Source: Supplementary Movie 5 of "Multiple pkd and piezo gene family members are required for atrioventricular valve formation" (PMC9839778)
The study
The authors make zebrafish mutants for candidate flow-sensing membrane proteins of the Pkd and Piezo families, and examine blood flow and the valve at the atrioventricular (AV) canal, between atrium and ventricle.

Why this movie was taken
It is part of the comparison of AV blood flow between genotypes. It shows the beating heart of one live pkd1a; pkd1l1; pkd2 triple mutant larva at 78 hours post-fertilization, chosen from larvae with normal cardiac looping. Brightfield, no fluorescent marker; one panel. The paper's heart views are ventral, anterior up, ventricle on the left, atrium on the right. The bar above the image is the authors' scoring of AV flow over three cardiac cycles: green, anterograde (atrium to ventricle); blue, null (no flow across the canal); red, retrograde (ventricle to atrium). A black vertical line on the bar appears to mark the current time. Frames are 4.13 ms apart; the printed clock runs from 0 to 1742.86 ms. Scale bar 50 µm.

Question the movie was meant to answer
In which direction does blood move across the AV canal during each heartbeat in this mutant, and for how much of the cycle?

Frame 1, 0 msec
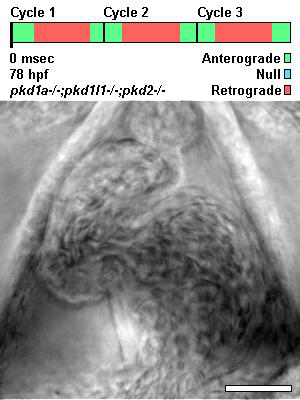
This is the two-chambered heart of a live larva. Venous blood fills the thin-walled atrium, which contracts first and pushes it through the atrioventricular (AV) canal. The ventricle then contracts and ejects it anteriorly into the outflow tract. Around this age in wild-type fish, endocardial cells lining the canal are reorganizing into multilayered valve leaflets (PMC4894956) that come to limit backflow while the ventricle squeezes. Work in zebrafish links this remodelling to flow sensing by the endocardium, with klf2a expression depending on reversing flow in the canal (PMC2773122). Pkd2 is a cation channel, and polycystin-1-type proteins such as Pkd1a and Pkd1l1 are its partners (PMC5318412); removing all three tests whether the canal can still build a competent valve.

At time zero the authors score flow as anterograde. The atrium is broad and densely packed with erythrocytes, which give the dark, grainy contrast, and its wall shows no drawn-in edge; the ventricle also contains blood. Erythrocytes lie continuously across the canal, beside rounded tissue at its posterior margin that is probably AV cushion or valve, so the passage looks open. A full, uncontracted atrium with forward flow would fit passive filling before atrial systole, although one still cannot show direction. The scoring assigns about 60% of each cycle to retrograde flow and none to null, which suggests a canal that rarely, if ever, seals; the coming frames should test that.

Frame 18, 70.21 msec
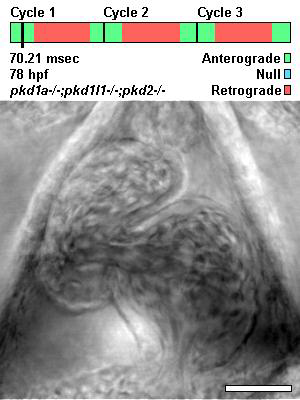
Blood first drifts forward while the atrium is still at rest, and then the atrium enters systole and drives it. Until about 60 ms no atrial wall draws in, yet erythrocytes on the atrial side of the canal already move toward the ventricle at about 0.3 mm/s, and faster inside the narrow canal. Low pressure in the relaxed ventricle probably draws in this passive flow.

From about 60 ms the inflow region empties of erythrocytes and the posterior and outer atrial walls pull inward as sharp edges, while the part nearest the canal stays packed. That order fits excitation starting at the sinus venosus pacemaker and sweeping toward the canal, as known in zebrafish. By 70 ms the erythrocytes approaching the canal have more than doubled their speed.

Erythrocytes in the canal merge into a dense band running from atrium to ventricle, blurred along its length as expected for fast flow. The rounded tissue at the posterior margin loses its bulge into the passage, and the channel widens, probably because the stream pushes this tissue aside. The ventricle becomes rounder anteriorly as it takes up blood, consistent with the anterograde score. So forward filling works in this mutant; whether the canal can close awaits ventricular contraction.

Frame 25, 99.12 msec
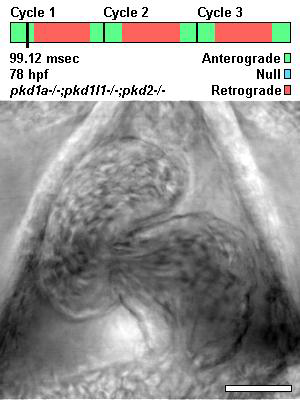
Atrial systole is now advancing toward the canal and still filling the ventricle. The anterior atrial wall near the canal draws away from the ventricle, and a pale, erythrocyte-poor margin widens beneath it. That margin could be thickening wall, cardiac jelly or plasma. Inside the atrium, erythrocytes change from a packed, grainy mass to streaks that converge on the canal like a funnel, as expected when a contracting chamber drives blood through a narrow outlet.

The ventricle is still relaxed: its anterior and posterior ends bulge further, and dark erythrocytes collect just beyond the canal, some apparently curling into its posterior part. This supports net anterograde flow, in line with the score.

The broad band across the canal has tapered to a narrower neck, so the widening noted earlier was brief. Contraction of the canal myocardium or a thinning supply of cells could explain this. Streaks still cross the neck, so it has not visibly sealed, and ventricular contraction has yet to test it.

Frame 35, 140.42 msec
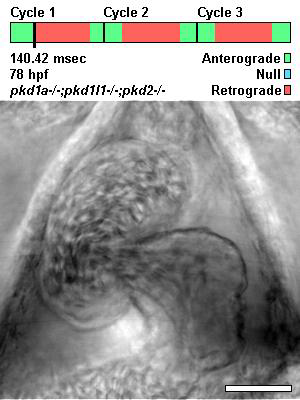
Atrial systole is finishing, and the ventricle is close to its fullest. The anterior and outer atrial walls draw further inward and much of the lumen turns pale, with few resolvable erythrocytes left, while the ventricle's posterior end keeps expanding. This reciprocal change supports net anterograde flow up to now.

Long streaks in the canal give way to shorter, more separate erythrocytes, and by 140 ms those on both sides of the canal come to a halt. Forward flow therefore ends as the atrium runs out of blood and the pressures in the two chambers converge. A paler, faintly striated band has appeared along the ventricle's inner, atrium-facing side; this could be wall starting to thicken, but there is no clear ventricular squeeze yet.

The canal is not visibly sealed at this standstill. The neck seen at 99 ms broadens again within about 10 ms, so it was probably a brief shape of the stream and not sustained canal constriction. Erythrocytes still span the passage as the stream stops, and the authors' score is about to switch to retrograde. The walls do not yet show the reversal: the atrium is still drawn in and the ventricle still distended.

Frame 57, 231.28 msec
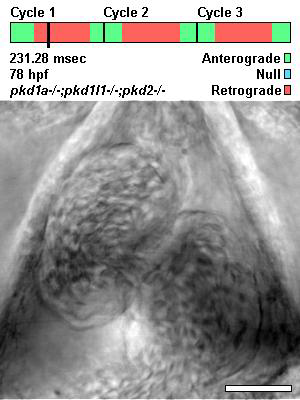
Blood briefly refluxes, then the ventricle begins systole while the atrium relaxes and refills. Just after 140 ms, erythrocytes beside the canal turn back toward the atrium at roughly 0.3 mm/s, and by about 170 ms those on its atrial side have almost stopped. The atrium is tightest and the ventricle largest until about 165-175 ms, so this reversal slightly precedes visible wall motion in either chamber, and its driving pressure cannot be read from the walls.

From about 170 ms the ventricle's atrium-facing side, and soon its posterior end, start to draw inward, and its anterior erythrocytes begin moving toward the outflow tract. Ejection has therefore started. The atrium relaxes at the same time: erythrocytes enter at its posterior venous end, stream forward and pack the chamber as its wall bulges anteriorly and outward. Venous return thus supplies most of the visible refill.

A rounded, arc-edged mass stands in the canal from about 165 to 215 ms. It keeps nearly the same place while cells around it move, so it is more likely cushion or immature leaflet pushed back by the reflux than a bolus of erythrocytes. Dark, cell-like material still adjoins it, so a seal is not shown, but few cells can be seen crossing.

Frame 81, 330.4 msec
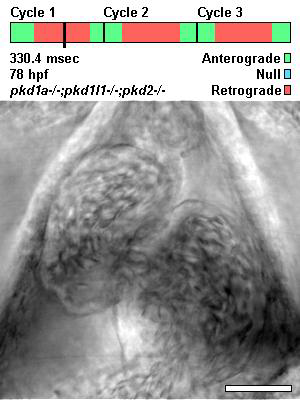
The ventricle is now in steady systole and sends most of its visibly moving blood toward the outflow tract. Its posterior end lifts by about 10 µm and its inner, atrium-facing side draws inward, while smooth, cell-poor bands widen there, probably thickening myocardium, perhaps with some cardiac jelly. Erythrocytes in the anterior lumen move toward the outlet at about 0.3 mm/s throughout. The outflow region becomes rounder and more sharply outlined, as expected if it is receiving this blood.

Movement through the canal is slow by comparison. Erythrocytes just inside the ventricle drift toward the atrium-facing side and many then turn anteriorly. Those on the canal's atrial side advance into the atrium at only about 0.05-0.1 mm/s, and are carried mainly forward with the refilling chamber. The retrograde score therefore corresponds here to a slow leak at most, although backflow outside the plane of focus could be missed.

The atrium stays packed and its anterior wall bulges further, mostly by venous return. In the narrowed canal, rounded, cell-like shapes keep changing and no continuous leaflet line separates the chambers. The tissue may be restricting flow without sealing, but these frames cannot tell a slow leak from near-closure.

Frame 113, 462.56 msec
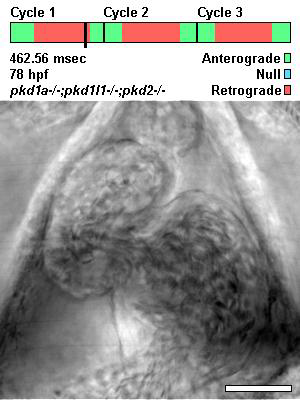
The ventricle changes from ejecting forward to leaking strongly backward before its squeeze has ended. Its anterior erythrocytes still move toward the outflow tract until about 370 ms, then reverse and head for the canal. From about 350 ms, erythrocytes at the canal's ventricular mouth accelerate toward the atrium, reaching about 0.6 mm/s at 400-440 ms, and those on the atrial side reach about 0.4 mm/s before slowing by 462 ms. This is regurgitation seen in the cells themselves, and it agrees with the retrograde score.

The ventricle's posterior end keeps lifting and its atrium-facing wall stays drawn in, so the leak runs while the chamber is still shrinking. The outflow region remains large and round, as expected if it holds ejected blood; pressure stored there, or a closing outlet, probably makes the canal the easier exit late in systole.

From about 376 ms dark material forms a continuous band between the chambers, and at about 396-417 ms the ventricular erythrocytes stretch into aligned streaks. Nested arcs reappear at the canal's posterior margin as the stream weakens, but no leaflet line crosses it. The canal therefore fails in late systole. The atrium is near its fullest and shows no clear contraction yet.

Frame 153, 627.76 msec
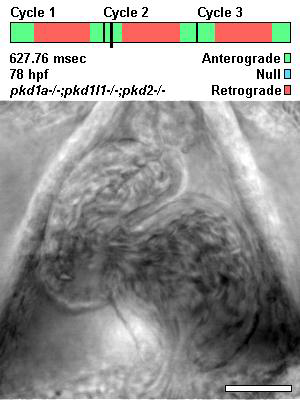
Flow through the canal turns forward again, and the ventricle refills before the atrium contracts. Erythrocytes on both sides of the canal stop and reverse at about 480-487 ms, slightly before the score turns anterograde, as the ventricle's posterior end begins to descend. They then stream steadily into the ventricle, at about 0.3 mm/s on the atrial side and faster in the canal, while the atrium stays broad and packed until roughly 600 ms. Early filling is therefore probably passive, driven by falling ventricular pressure. The ventricle's atrium-facing wall lags: it keeps drawing inward until about 525 ms, deepening the cleft between the chambers, and moves outward only from about 585 ms. The outflow region shrinks and loses its round outline, probably by elastic recoil as its stored blood drains onward.

Rounded tissue stands at the canal's posterior margin, probably cushion or immature valve. It narrows the passage without sealing it: streaks still pass along its anterior side.

By 627 ms the second atrial systole has begun. The venous end and outer wall pull inward, the inflow region clears, and blurred streaks converge on the canal while ventricular blood swirls.

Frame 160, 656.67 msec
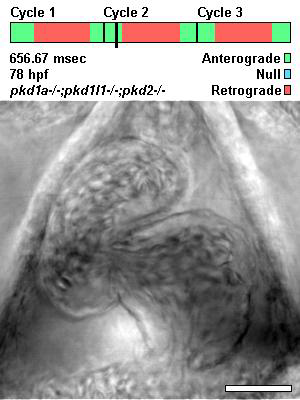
The second atrial systole now sweeps from the venous end toward the canal, emptying the atrium into a still relaxed ventricle. The posterior atrium turns paler and loses its resolvable erythrocytes, while its outer and anterior walls pull inward. At the same time the ventricle's posterior end descends and its anterior, atrium-facing end rounds outward, so the volume exchange supports net anterograde flow, as scored.

Erythrocyte streaks fan into the canal most strongly until about 652 ms. By 657 ms they are shorter and less distinct there, and separate grains crowd the ventricle beyond, which suggests the inflow is beginning to slow. The pale margin beneath the anterior atrial wall widens again, as in the first beat, so it is probably contracting wall or cardiac jelly.

A thin line along the canal's anterior side holds its place for about 20 ms while the blood around it changes. It is therefore more likely cushion or leaflet edge than passing cells, and some "streaks" noted there earlier may have been tissue. The canal remains open.

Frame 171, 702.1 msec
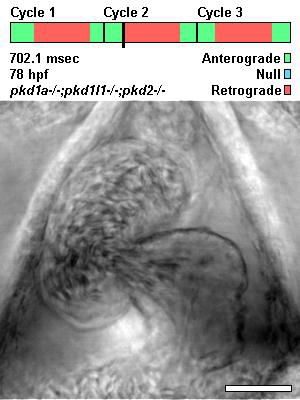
The atrium finishes its second systole, leaving the ventricle near its fullest as the score changes to retrograde. The anterior atrial wall keeps drawing toward the canal as a sharp contour, and the erythrocytes beneath it thin out until few remain by 694-702 ms. Meanwhile the ventricle's posterior end descends and its atrium-facing side fills with densely packed erythrocytes. This matched exchange supports net forward flow until close to the switch.

Long, smeared streaks in the canal shorten into distinct erythrocytes, as in the first beat. By 702 ms the cells on both sides of the canal have come to a halt and are on the point of turning back, which fits atrial and ventricular pressures converging. Erythrocytes still span the canal, so it enters the reversal without a visible seal. Neither ventricular squeeze nor atrial refilling is yet evident: both chambers are at their end-filling shapes, so the walls do not reveal what starts the reversal.

The line along the canal's anterior side shrinks to a short stub by 673 ms and is then hard to separate from passing cells. It may be a leaflet edge pushed aside, but that identification is now less secure.

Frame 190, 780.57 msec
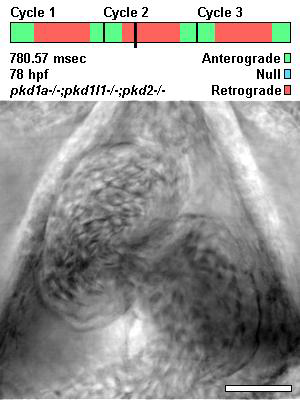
A brief reflux crosses the canal, and then the ventricle starts ejecting as the atrium relaxes and refills. Just after 702 ms, erythrocytes at the canal's ventricular mouth move toward the atrium at up to about 0.4 mm/s; by about 740 ms movement on the atrial side has almost stopped. The outer atrial wall stays at its tightest until about 740 ms, so most of this pulse comes before that wall visibly relaxes, as in the first beat.

From about 730 ms the ventricle's anterior erythrocytes move toward the outflow tract and its atrium-facing side begins to draw in, although its posterior end barely moves. Ejection therefore starts while the chamber still looks full. In the atrium, distinct erythrocytes gather at the venous end and, from 743 to 780 ms, stream forward and pack the chamber as the outer wall swings outward and loses its notch. Venous return is again the major source of refill.

A rounded, arc-edged shape returns in the canal at about 743-768 ms, at the same phase as in the first beat. It holds its place for some 25 ms, as expected of cushion or immature leaflet pushed back by the reflux. Dark, cell-like material still surrounds it, so closure is not evident, but little blood visibly crosses while it is there.

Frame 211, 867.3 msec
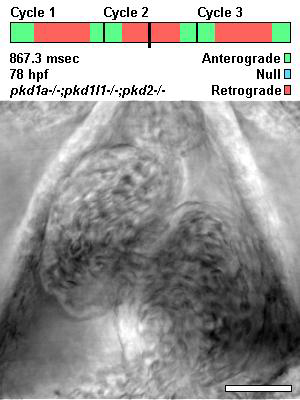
The ventricle moves through the ejecting part of its second systole, with blood going mainly to the outflow tract. Its posterior end lifts by about 10 µm and its atrium-facing side draws inward, leaving a smooth, cell-poor posterior zone that is probably thickening wall. Its anterior erythrocytes move toward the outlet at about 0.3-0.4 mm/s, and the outflow region becomes rounder by 867 ms, as it would if it is taking up this blood.

The atrium swells as the ventricle shrinks. Its anterior wall rises, its outer wall loses its sharp edge, and its erythrocytes change from a dense, blurred mass to curved streaks, with a whorl near the venous end by about 850 ms. Venous inflow can explain most of this stirring, because erythrocytes on the atrial side of the canal advance at only about 0.05 mm/s.

The rounded shape in the canal is no longer distinct by about 826 ms, and a dark, cell-like band then joins the chambers without a visible leaflet line. The interval is scored retrograde, but the visible leak is slow, as at this phase of the first beat. The canal tissue may restrict flow for now without forming a seal that can be seen.

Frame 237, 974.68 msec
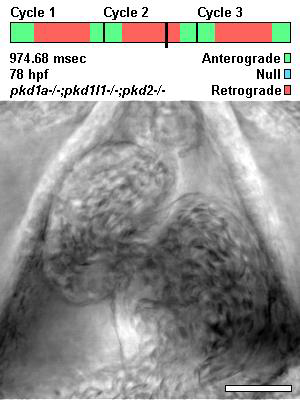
Late in its second squeeze the ventricle switches from forward ejection to strong backflow through the open canal. Its posterior end keeps lifting and rounding up, and the smooth, cell-poor zone there persists, which supports thickened myocardium squeezing erythrocytes out of that part of the lumen. Anterior erythrocytes move toward the outlet until about 940 ms, drawn into aligned streaks at about 884-904 ms, then turn and move toward the canal. The outflow region is large, sharply outlined and grainy by 975 ms, as expected if it holds the ejected blood.

Erythrocytes at the canal's ventricular mouth speed up toward the atrium from about 905 ms, and by 960-975 ms reach about 0.6 mm/s there and 0.4 mm/s on the atrial side. Straight streaks parallel to the passage stand out at about 938-958 ms. Backflow thus gains strength just as forward ejection ends, while the ventricle is still shrinking.

A pale, pointed lip, probably canal wall or cushion, persists on the canal's anterior side, but dark, cell-like material continues past it and no leaflet line meets it. The atrium's anterior wall bulges further and its erythrocytes form curved arcs, consistent with regurgitation plus venous return. The late-systolic failure to seal thus recurs, matching the retrograde score.

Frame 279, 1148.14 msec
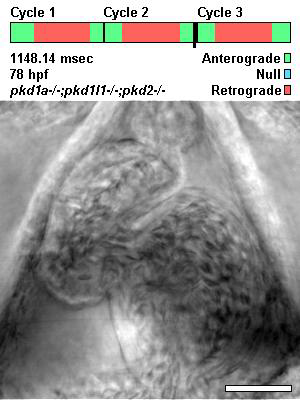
The ventricle finishes its second squeeze, then relaxes and takes up blood before the atrium contracts. Backflow continues but weakens: erythrocytes beside the canal slow and turn forward at about 1045 ms, about 10 ms before the score becomes anterograde. The ventricle's posterior end then descends slowly, and erythrocytes stream in at about 0.25-0.3 mm/s on the atrial side while the atrium remains broad and packed. Falling ventricular pressure probably drives this early filling, as in the first beat. The atrium-facing wall again lags: it keeps drawing inward until about 1090 ms, lengthening and sharpening the pale lip and the cleft beside it, and has only just begun to move out by 1148 ms. The outflow region meanwhile loses its sharp, round outline.

A rounded structure with nested arcs stands out at the canal's posterior margin from about 1030-1060 ms and stays there for nearly 90 ms while neighbouring erythrocytes rearrange. This strengthens its identification as cushion or immature leaflet. Streaks still pass between it and the pale lip opposite. The tissue is therefore present yet does not visibly seal the canal, even around flow reversal.

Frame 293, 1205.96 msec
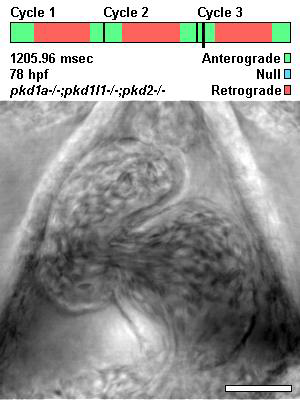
The atrium begins its third systole, turning steady passive filling into an active push of blood into the relaxed ventricle. Little changes until about 1177 ms, with erythrocytes still streaming forward through the canal. The venous end and outer wall then pull inward, the inflow region clears of erythrocytes, and a sharp contracted edge appears by 1206 ms. This comes about 575 ms after the matching phase of the second beat, close to the roughly 560 ms between the first two, so pacemaking and venous-to-canal conduction look regular in this mutant.

Erythrocytes near the canal change from separate grains to long, blurred streaks that converge on it from about 1185 ms, as the scored anterograde flow accelerates. The ventricle's anterior, atrium-facing end rounds outward, and its erythrocytes rearrange into a swirl-like pattern.

The nested-arc structure at the canal's posterior margin persists until about 1185 ms, then flattens as the stream strengthens. It is thus probably soft cushion or immature leaflet pushed aside by flow. A thin line reappears beyond the opposite lip, as in the second beat, which makes a tissue edge more likely there too.

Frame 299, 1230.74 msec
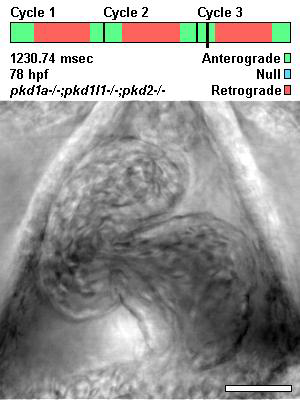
The atrium is in mid-systole, its squeeze spreading from the venous end toward the canal and emptying blood into the still relaxed ventricle. Its posterior lumen loses resolvable erythrocytes and the outer wall draws inward as a sharper edge. The anterior wall then pulls down, with the pale margin widening beneath it. The ventricle's posterior end descends and rounds out, and dark erythrocytes gather and swirl just beyond the canal from about 1222 ms. This exchange supports net anterograde flow, as scored.

Streaks across the canal are longest and most continuous until about 1218 ms, then become shorter and fainter, so inflow may already be past its peak, or fewer cells are arriving.

The short line at the tip of the anterior lip stays put while erythrocytes stream past, which strengthens its reading as a cushion or leaflet edge. Faint arcs reappear at the posterior margin by 1231 ms, perhaps as soft tissue recoils from a weakening stream. The passage between them remains open.

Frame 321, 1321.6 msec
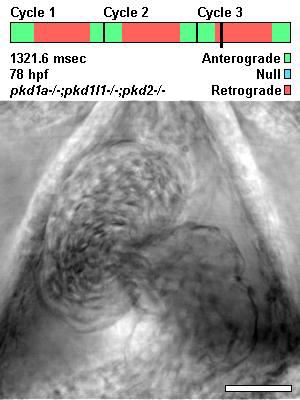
The atrium completes its third systole, blood briefly refluxes, and the ventricle starts to eject as the atrium begins to refill. Until about 1276 ms the anterior atrial wall draws down as a sharp contour and the converging erythrocyte streaks thin out. The ventricle's posterior end descends as densely packed cells accumulate inside the canal, supporting net forward flow until close to the switch to retrograde.

Erythrocytes beside the canal halt and turn back at about 1270 ms, while the atrium is still drawn in, and on the atrial side they have nearly stopped again by about 1300 ms. From about that time anterior ventricular erythrocytes move toward the outflow tract, although the ventricle still looks near its fullest. The reflux thus again starts before visible atrial relaxation or ventricular shortening.

By 1293 ms the atrial lumen is nearly free of resolvable erythrocytes. Distinct cells then enter at the venous end by 1305 ms and spread through the posterior atrium by 1322 ms, as the outer wall moves outward. Venous return again leads the refill.

A rounded, arc-edged shape bulges from the canal toward the atrium at about 1305-1322 ms, for the third beat running. This timing favours cushion or immature leaflet pushed back by reversing flow. No continuous seal is visible.

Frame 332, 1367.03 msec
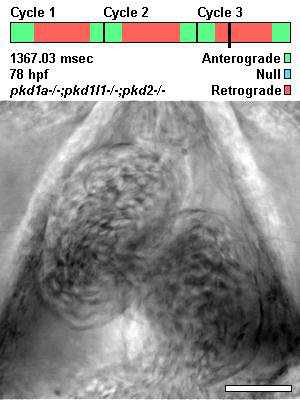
The atrium relaxes and refills mainly from its venous end, while the ventricle begins its third squeeze by sending blood toward the outflow tract. Erythrocytes already in the posterior atrium stream forward, and the pale zone under the anterior wall fills last, between about 1346 and 1367 ms, as that wall rises and the outer wall loses its beaded, contracted edge. On the atrial side of the canal, cells move mostly forward along with this refilling stream, and little enters from the ventricle. The brief reflux has passed, so the score remains retrograde while the visible leak is slow.

The ventricle's anterior, atrium-facing side draws in modestly by 1367 ms and its posterior end starts to lift. Its anterior erythrocytes move toward the outlet at about 0.3 mm/s, so atrial relaxation and early ejection run together.

The arc-edged shape in the canal loses its outline by about 1346 ms. Dark, cell-like material still lies beneath the pale anterior lip, with no visible seal. If the shape is cushion or leaflet, its excursion may restrict the passage, but it cannot be shown to close it.

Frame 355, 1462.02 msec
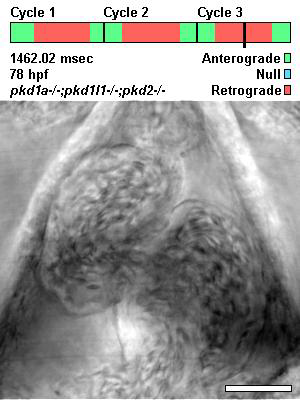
The ventricle is well into its third systole and ejects mainly toward the outflow tract. Its posterior end lifts steadily, with a smooth, cell-poor zone widening there, and its atrium-facing side draws inward. Its anterior erythrocytes move toward the outlet at about 0.3-0.4 mm/s, and the outflow region becomes rounder by 1462 ms.

The atrium expands as the ventricle shrinks. Its anterior wall rises, and the erythrocytes beneath it line up in curved rows from about 1383 ms, which persist. Venous inflow turning along the wall probably accounts for most of this, because erythrocytes emerging on the atrial side of the canal still move at only about 0.05-0.1 mm/s. Some slow regurgitation would fit the retrograde score.

Faint arcs reappear at the canal's posterior margin at about 1400-1429 ms, probably cushion or immature leaflet, then become hard to separate from cells. A dark, cell-like band bridges the canal beneath the pale anterior lip throughout, with no leaflet line across it. For the third time the canal shows no visible seal during ejection, yet also no fast leak, so its tissue probably offers some resistance at this phase.

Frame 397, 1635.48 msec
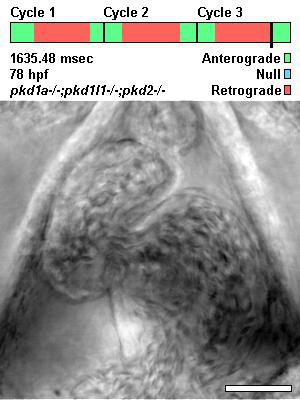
The ventricle completes its third systole, first ejecting into the outflow tract and then leaking back through the canal. Its posterior end keeps lifting until about 1600 ms and its atrium-facing side draws inward, while the outflow region swells and stays round. Anterior erythrocytes move toward the outlet until about 1510 ms, then turn back toward the canal. Over the same period, backflow beside the canal strengthens, with long streaks, to about 0.6 mm/s at the ventricular mouth and 0.4 mm/s on the atrial side at about 1530-1560 ms. It then fades as the ventricle turns pale with sparse grains. Forward ejection again gives way to regurgitation before the squeeze is spent.

The atrium stays packed and bulges further anteriorly, consistent with regurgitation plus venous return. The pale anterior lip becomes longer and sharper as the cleft between the chambers deepens.

Erythrocytes beside the canal turn forward at about 1611-1619 ms, shortly before the score changes, just as the ventricle's posterior end begins to descend. Nested arcs stand out opposite the lip by 1606-1635 ms, as near the previous reversal, and are probably cushion or immature leaflet. Dark cells and thin wavy lines, either streaks or tissue edges, lie between them. No seal is evident, and no standstill longer than the turn itself is seen.

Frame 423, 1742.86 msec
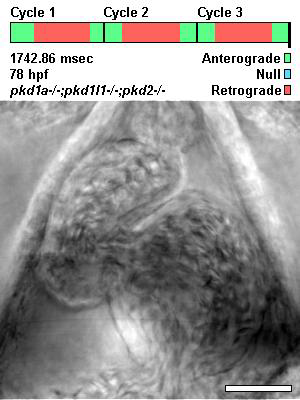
The ventricle relaxes and fills passively, closing the third cycle. Its posterior end descends, while its atrium-facing wall again lags, drawing inward until about 1665 ms and moving outward only from about 1710 ms. The outflow region loses its round outline by about 1706 ms. The atrium stays broad and packed with no contracted edge as erythrocytes stream forward at about 0.25-0.3 mm/s beside the canal, so falling ventricular pressure probably draws blood in, as scored. Erythrocytes gather in short, parallel rows on the ventricular side.

The nested arcs persist at the posterior margin. A dark line along the passage keeps nearly the same place from about 1672 to 1706 ms while nearby cells rearrange, favouring a tissue edge over a streak of blood, though aligned cells remain possible. Cell-like material still lies beside it.

Across three beats, the scoring gives about 61% retrograde flow and no null phase. The visible backflow has the same pattern each time: a brief reflux, a slow leak during ejection, and a strong late return. Contraction order is constant and beats come about 560-575 ms apart, so the failure probably lies in canal tissue that is present but incompetent. This single larva cannot show how Pkd loss causes it.

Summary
In this larva, each beat fills the ventricle through the AV canal, first passively and then by atrial contraction. The ventricle then ejects into the outflow tract, but late in its squeeze blood also runs back through the canal. Beats come about 560-575 ms apart. The atrium squeezes from the venous end toward the canal (about 60-165, 615-730 and 1180-1290 ms), then refills mainly from its venous end. Retrograde scoring spans about 146-497, 694-1055 and 1276-1631 ms.

Within each retrograde period the erythrocytes show three phases. A brief reflux starts at about 140, 702 and 1270 ms. Ejection follows (about 170-370, 730-940 and 1300-1510 ms): anterior ventricular erythrocytes move to the outlet at about 0.3 mm/s, while those on the canal's atrial side creep at about 0.05 mm/s. Then the ventricular cells turn, and strong backflow runs until about 480, 1045 and 1612 ms. Nested arcs and a pale lip beside the canal are probably cushion or immature leaflet tissue, but no continuous seal appears. Regular order and timing point to incompetent canal tissue more than disturbed rhythm.

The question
The authors score blood as anterograde for about 39% of the three cycles and retrograde for about 61%, with no null phase. The movie supports both directions by eye. Erythrocytes beside the canal turn backward and forward within about 20 ms of the scored changes. Forward flow is about 0.3 mm/s on the atrial side before atrial systole and clearly faster during it. Late backflow reaches about 0.6 mm/s at the ventricular mouth and 0.4 mm/s on the atrial side.

The middle of the retrograde period is less certain: visible movement through the canal is slow, and out-of-focus flow could be missed, so the absence of a null phase there rests on the scoring. In the paper's 78 hpf wild-type movie the scoring gives about 45% anterograde, 28% null and 27% retrograde. Its flow follows the same order, with a short reflux and a late reflux, but the ejection phase between them is scored null. The mutant thus differs in kind mainly by losing that null phase.

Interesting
1. Backflow is strongest late in systole (about 370-480, 930-1045 and 1500-1612 ms), beginning as forward ejection ends while the ventricle is still shrinking. Pressure stored in the outflow tract, or a closing outlet, might make the canal the easier exit. I am confident of the order and unsure of the cause. Pressure measurements or imaging of the outflow valve could test it.

2. Rounded, arc-edged tissue seems to bulge into the canal after each early reflux (165-215, 743-768, 1305-1322 ms), when flow there nearly stops, and nested arcs stand at the posterior margin around each forward turn. The tissue may move and resist flow but be too short, soft or misplaced to seal. I am moderately sure it is tissue. Fast light-sheet imaging with an endocardial reporter could show its shape and contact.

3. The ventricle fills before atrial contraction (about 485-615, 1045-1177 ms), while its atrium-facing wall still draws in. The wild-type movie also shows forward flow before atrial contraction, so this is not itself a sign of the defect; regurgitated blood might enlarge it. Chamber volumes could be compared with siblings.

